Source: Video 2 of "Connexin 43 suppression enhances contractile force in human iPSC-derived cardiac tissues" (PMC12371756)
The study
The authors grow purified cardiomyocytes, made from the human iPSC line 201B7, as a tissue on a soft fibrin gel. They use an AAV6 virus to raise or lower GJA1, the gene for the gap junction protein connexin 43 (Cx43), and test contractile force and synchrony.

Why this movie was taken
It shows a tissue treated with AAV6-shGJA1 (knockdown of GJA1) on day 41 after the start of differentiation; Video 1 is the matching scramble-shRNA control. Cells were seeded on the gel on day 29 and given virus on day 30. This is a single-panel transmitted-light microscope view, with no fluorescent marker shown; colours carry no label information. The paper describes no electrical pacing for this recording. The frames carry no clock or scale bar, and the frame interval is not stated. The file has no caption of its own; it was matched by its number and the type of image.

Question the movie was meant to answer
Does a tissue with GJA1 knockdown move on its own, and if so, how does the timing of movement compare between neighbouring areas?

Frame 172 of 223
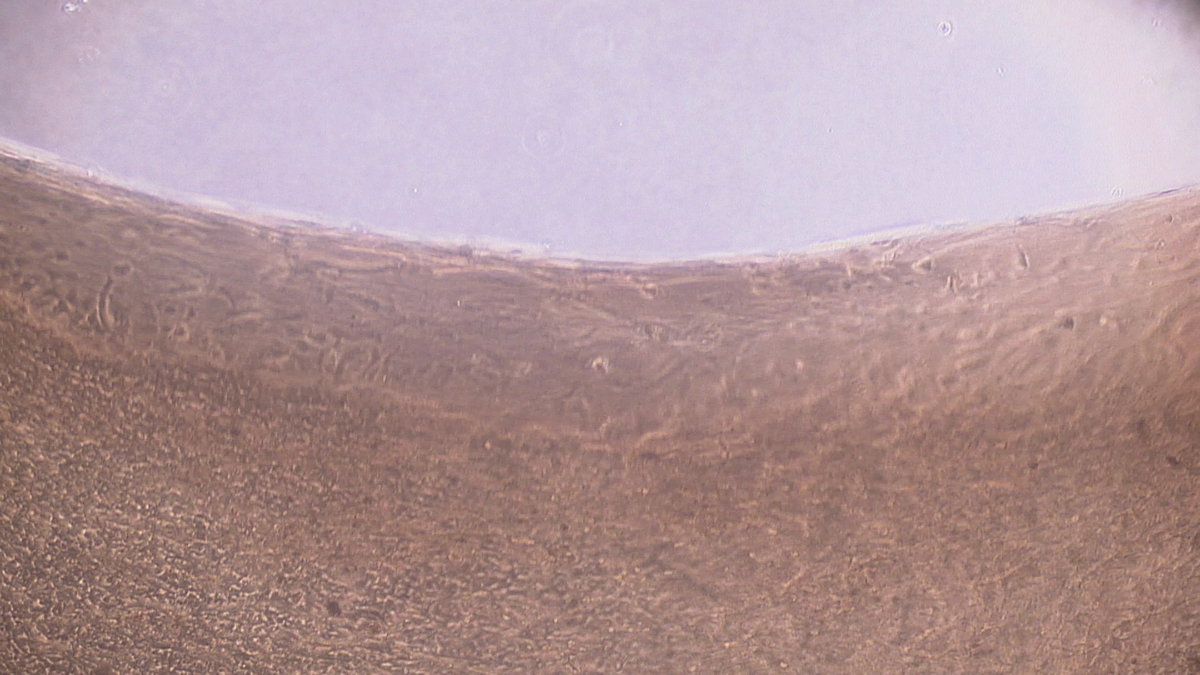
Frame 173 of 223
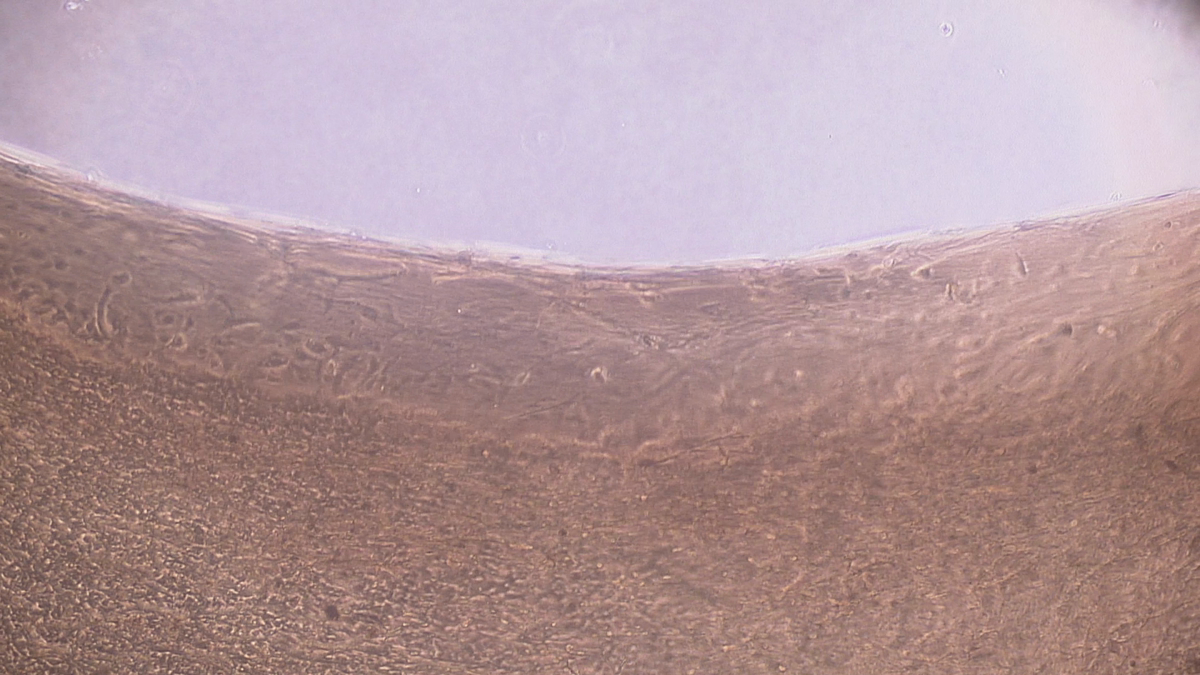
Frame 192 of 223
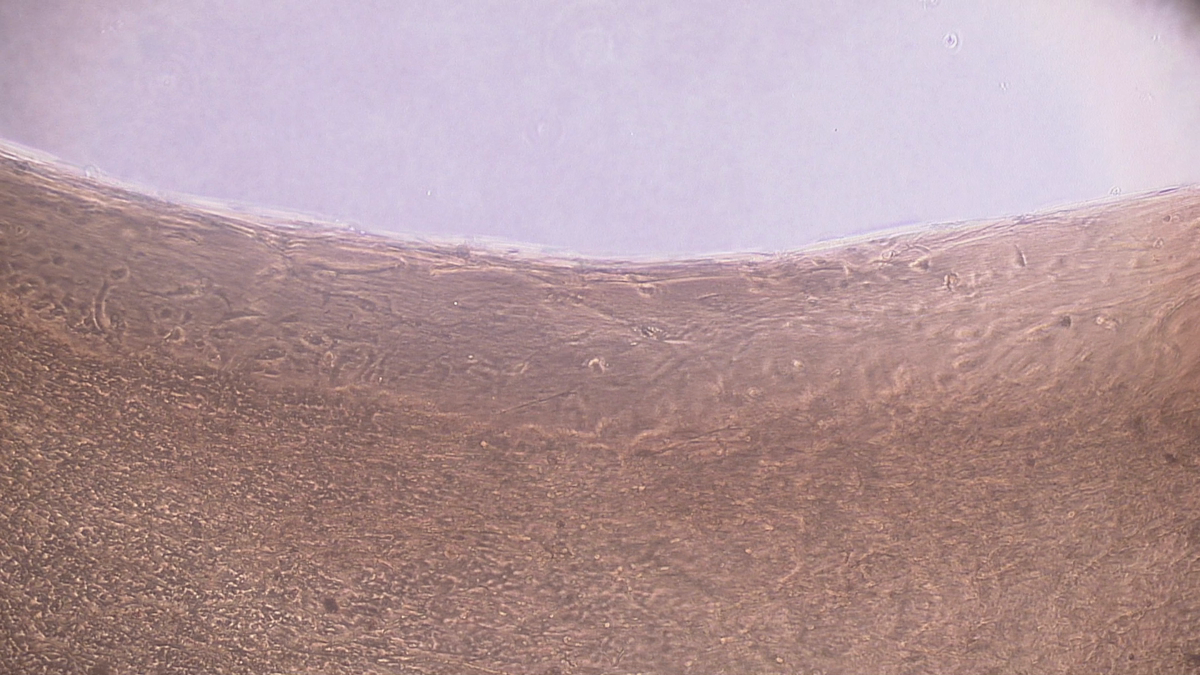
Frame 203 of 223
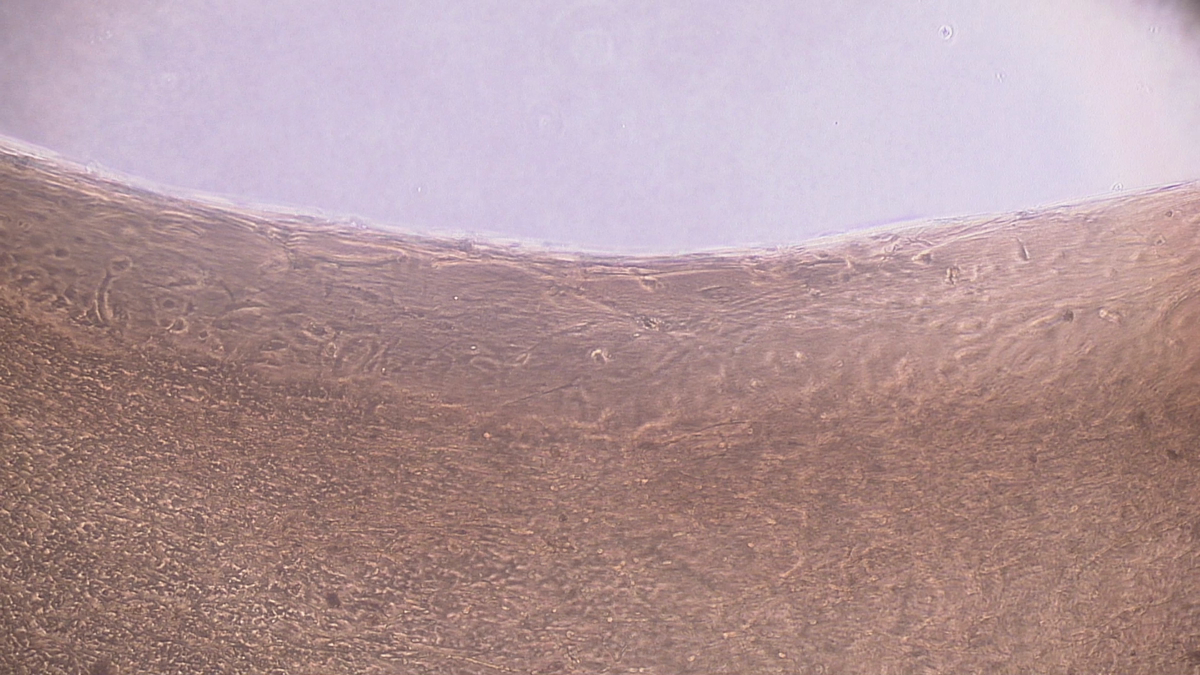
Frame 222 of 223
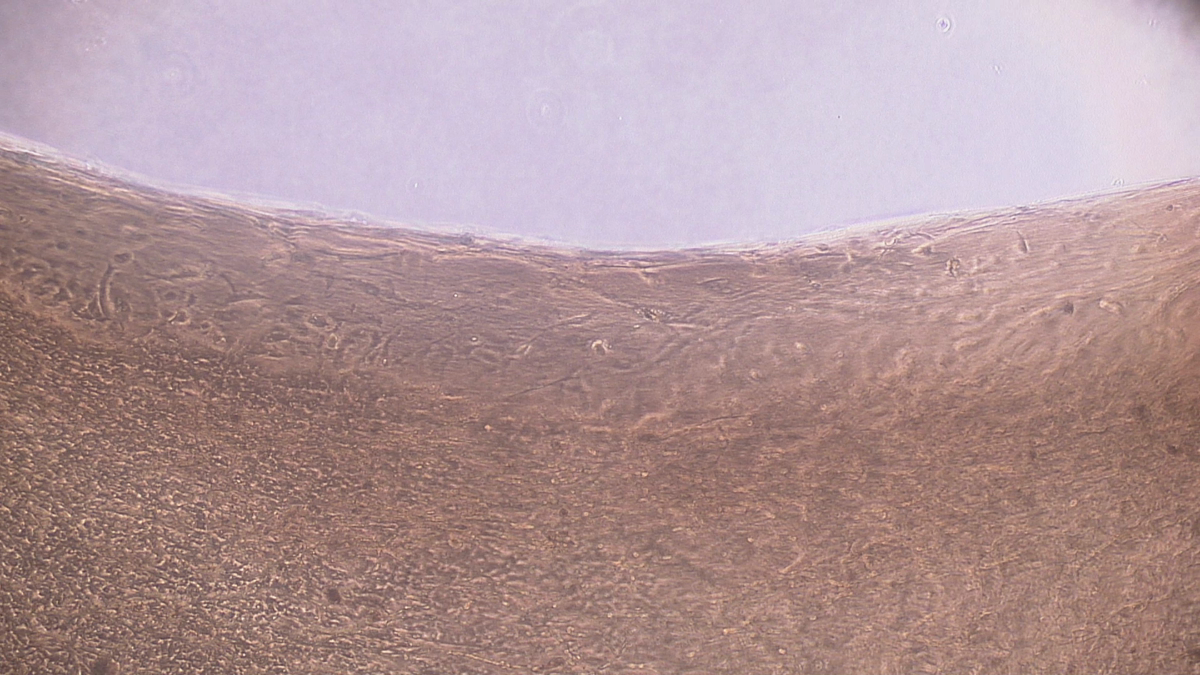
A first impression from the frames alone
A local patch contracts again while neighbouring tissue is still relaxing. Seen in frames: about 30 frames after the third beat began, the right margin turns slightly inward at about frames 200-203. The left and central margins keep returning outward, marks are drawn toward the patch and pass their resting sideways position, and the right margin gets home about 3 frames later than the left. Established knowledge: passive elastic recoil should not pull marks past rest toward one patch, and weak gap-junction coupling favours confined activations. Inference: a second activation, such as an afterdepolarisation, a separate focus or local re-entry, happened in a patch that did not recruit the sheet. This is the clearest mistimed movement between neighbours, but it is overt only once.

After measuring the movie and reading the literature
A patch of heart tissue squeezes twice
In one lab-grown human heart tissue with the gap-junction gene GJA1 knocked down, tissue at the right edge of the view clearly squeezed again during one of four recorded relaxations while the rest kept relaxing; the cause is untested.

What cannot be settled comes first. No voltage or calcium was recorded in this tissue, and there is only one knockdown tissue movie. A second electrical activation, and any role for Cx43, are therefore untested. The one indirect test, a calcium movie of a different knockdown culture, found a single transient per beat in 192 of 192 blocks.

What is seen is solid but small in number. In 1 of 4 recorded relaxations, the right edge of the tissue re-lengthened to about -1.9% area strain by frame 199, shortened again to about -2.9% by frame 204, then relaxed. Re-shortening at the left and centre-left was 0.05% or less in all four. Subtracting earlier beats leaves displacements converging on the right edge, up to 3.1 px against about 0.4 px between ordinary beats. Marks overshot their sideways resting position only in this beat. Sharpness and brightness did not change. The divergence test that the reader offered as a refutation thus shows local shortening.

Around it sits a milder feature: relaxation stalls about 26-34 frames after onset in 4 of 4 knockdown relaxations and in 0 of 5 scramble beats. With one tissue each, this cannot be credited to knockdown, and the paper's own knockdown traces show single decays. Whether the right edge also re-shortens in the two earlier beats is not established: 0.20-0.24% is close to the worst scramble tracking noise, 0.14-0.20%.

Several measurements went against the reader or against me. The right lags the left by about 1 frame, not 3. The bright margin only stalls, as in earlier beats. The strain is along one axis and greatest at the frame edge. The left was also somewhat delayed, by 0.3-1.6 frames, and shifted sideways.

Two explanations are about equally likely. Active tension may have returned late in a patch, as in known aftercontractions, which models say weak coupling would make more variable. Or unequal patches may have pulled on each other without any second activation; that was reported on rigid surfaces but not on hydrogel, which weakens it for this soft gel without excluding it.

The authors describe this movie as synchronised and score synchrony by time to first peak, which cannot register relaxation. The finding is one mapped case of a known kind. Calcium or voltage imaging at the margin of several knockdown and scramble tissues, scored through relaxation, would decide.

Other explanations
1. Mechanical interplay with no second activation (inferred, about 40%): a slowly relaxing patch shortens as its neighbours lose tension. For: a shoulder in 4 of 4 relaxations; single calcium transients; PMC9299844 shows multiphasic motion with uniform action potentials. Against: that paper saw it on rigid surfaces and not on hydrogel, and this tissue is on soft fibrin; a fixed mechanical cause does not say why 1 beat of 4 differs.
2. Tissue outside the field contracting and pulling on the view (about 12%). For: the effect peaks at the right edge and dx shifts rightward across the whole field, left included (about 0.7 px). Against: a simple pull should stretch the in-field patch, which instead shortened by 1.1% in y with exx flat.
3. Out-of-plane tilt or tracking error (about 8%). For: one-axis strain near the image edge. Against: unchanged sharpness and brightness and a smooth displacement field. Tilt was not measured directly.
4. Two-phase viscoelastic recoil: may explain the shoulder in 4 of 4, but not local re-shortening in 1 of 4.
An afterdepolarisation, a separate focus and local re-entry cannot be told apart here.

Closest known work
NEAREST: PMC4160570 (opened, passages): rat engineered heart tissue under 4-aminopyridine shows aftercontractions during relaxation, abolished by RyR2 or NCX inhibition. Same: contraction within relaxation, irregular between beats. Differs: drug-induced, whole-tissue force, not mapped.
PMC9299844 (opened, passages): hiPSC-CM monolayers on rigid surfaces show regional multiphasic contraction with uniform action potentials. Same: local extra phases of motion. Differs: absent on hydrogel; Cx43 not manipulated.
PMC7511828 (opened, passages): relaxation in hiPSC-CM sheets has fast and slow phases; resembles the shoulder.
PMC12047796 and PMC4682961 (opened, passages): models in which weaker coupling exaggerates variable afterdepolarisations or helps a cluster trigger extra beats; predictions only.
Seen as titles and openings only: PMC3433449, PMC10813327.
LEFT AS NEW: one spatially mapped local re-shortening in one spontaneously beating GJA1-knockdown human tissue on soft gel.

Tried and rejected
Drift (strain is drift-free); defocus or brightness change (flat); beat-to-beat tracking noise; clipped search range in a check (widened); repeated or spliced frames (only the last frame of the file is odd); misalignment of beats (onset-to-alignment interval 20.7-20.9 frames in all three whole beats); extra calcium transients in Videos 3 and 4 (none; the detector found both main transients in every block). Dropped from the first version: that a second activation occurs in every beat (only the shoulder does), and that the right lag is about 3 frames. Not run: direct tilt measurement; strain beyond the frame.

